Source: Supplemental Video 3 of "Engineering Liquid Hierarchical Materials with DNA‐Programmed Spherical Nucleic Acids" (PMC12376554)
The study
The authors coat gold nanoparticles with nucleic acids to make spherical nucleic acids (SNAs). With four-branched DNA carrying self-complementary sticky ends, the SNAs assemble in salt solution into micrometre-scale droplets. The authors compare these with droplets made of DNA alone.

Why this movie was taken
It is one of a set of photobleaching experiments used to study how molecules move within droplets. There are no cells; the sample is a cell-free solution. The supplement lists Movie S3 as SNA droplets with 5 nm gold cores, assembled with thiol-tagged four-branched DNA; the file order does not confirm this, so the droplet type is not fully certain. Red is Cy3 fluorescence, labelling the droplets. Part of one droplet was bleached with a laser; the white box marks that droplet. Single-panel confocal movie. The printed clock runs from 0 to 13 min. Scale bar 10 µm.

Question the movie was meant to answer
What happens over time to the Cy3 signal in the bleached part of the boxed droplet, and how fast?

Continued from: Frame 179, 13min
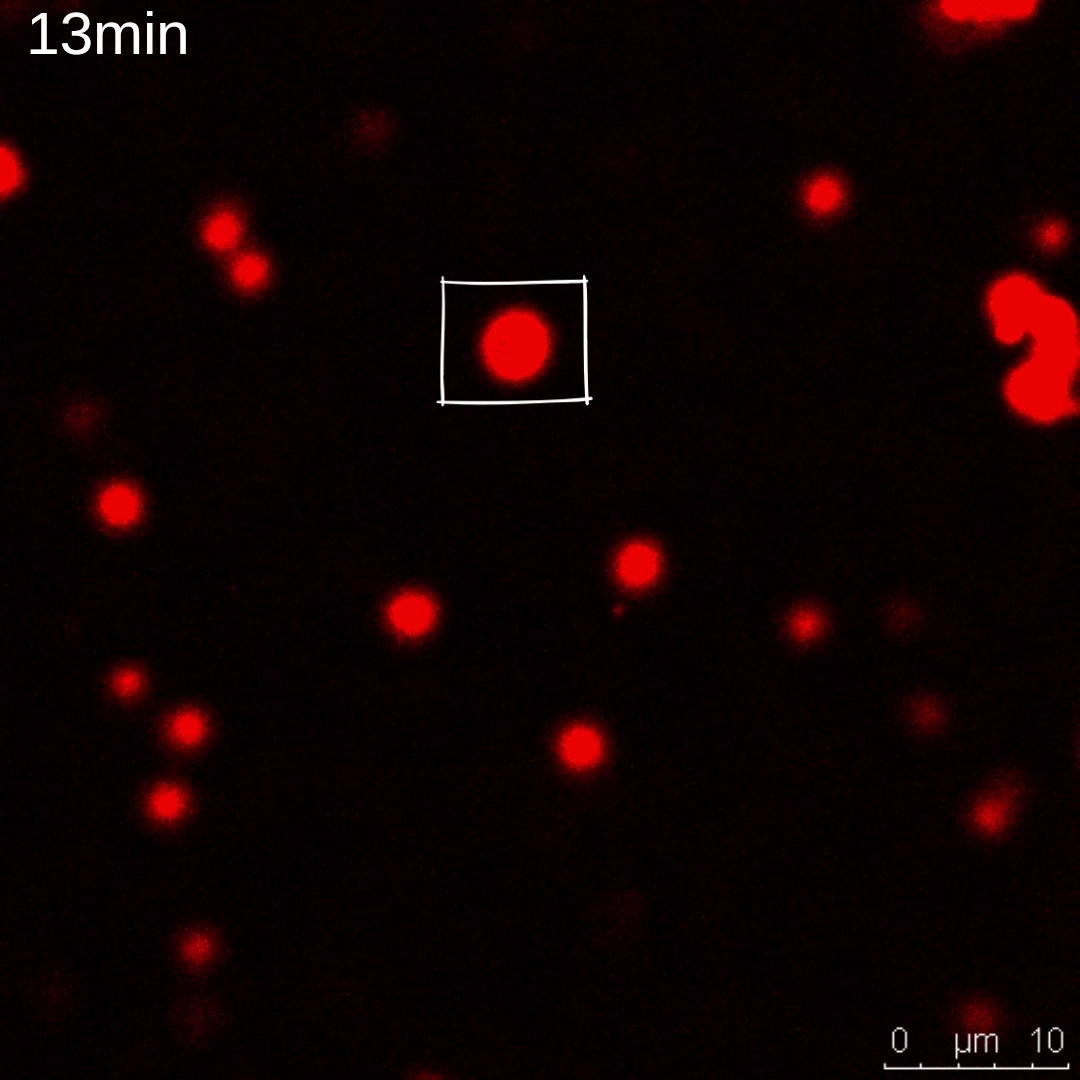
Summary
These cell-free droplets hold together because sticky ends on four-branched DNA, anchored to gold cores, pair, break and re-pair. The same field appears in the companion bright-field movie listed for 5 nm cores, so this is very probably the 5 nm SNA sample. The laser bleached Cy3 in an off-centre spot about 1.3 µm wide. Label entered from the first new scan onward: the spot's centre rose from about 36% of the surrounding displayed signal at bleaching to 64% by 4 min, 81% by 8 min, 93% by 11 min and 98% by 13 min, while the hole narrowed in place. Labelled DNA most likely moved in from the surrounding dense phase by exchanging partners. Free DNA would have refilled the spot within seconds, so crosslinking probably holds each strand back. The boxed droplet kept its size and place, so it was probably stuck to the glass. More droplets came into view, probably by settling, and a large cluster arrived at the field edge around 6–7 min. The touching group stayed lobed and gained a small projection. Small settled droplets dimmed steadily from their first appearance, but kept their size in bright field, so slow focus drift or loss of fluorescence, not dissolution, is the likely cause.

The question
The Cy3 signal returned gradually and nearly completely on this display. About half of the displayed deficit had gone by roughly 5 min and about 70% by 8 min, with a slow tail to 13 min. Diffusion within a droplet of this size then suggests about 0.0001–0.0003 µm²/s. The early gain, up to 4 min, came while the droplet's edge stayed equally sharp, so focus drift does not explain it; later steps are less secure. The movie answers "what happens" clearly and "how fast" approximately. The display is saturated, the clock and scans are out of step by up to about a minute, and only one droplet was bleached, so near-uniformity does not prove full recovery. In the companion all-DNA movie, a wider spot of about 2.5 µm filled within about 2–3 min, which implies exchange at least ten times faster; the SNA network is therefore probably slower, though that comparison also rests on one saturated droplet. A lighter patch in bright field at the bleached place fades over similar minutes. It may report gold–DNA refilling the spot, or only Cy3's own absorption.

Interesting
1. Internal mixing without rounding. The touching group kept its lobes for 13 min, and from about 3–4 min a small projection grew beneath its upper droplet, where bright field shows a small body lodged but not absorbed. High viscosity, elasticity or glass pinning could explain this. Other DNA droplets with longer sticky ends also fused more slowly although the mobility of their DNA did not differ significantly (PMC10044877). I am confident the group did not round up, but unsure why. Test: fuse droplets with optical tweezers away from glass, varying salt and temperature.

2. Possible joining at the field edge. Two bright bodies in the arriving cluster were separated by a dimmer gap, which filled steadily until they formed a continuous band by 13 min. This could be contact, fusion, or out-of-focus parts coming into focus as the plane drifted; my confidence is low because the edge cuts them off. Test: z-stacks of centred pairs carrying two different dyes, to distinguish sticking from mixing.

3. Accumulation and uneven attachment. Bright droplets roughly doubled; some stayed put within about 0.3 µm, others left between scans. Gold-weighted settling followed by variable adhesion is likely, with moderate confidence. Test: image from the side, compare gold core sizes with DNA-only droplets, and passivate the glass.

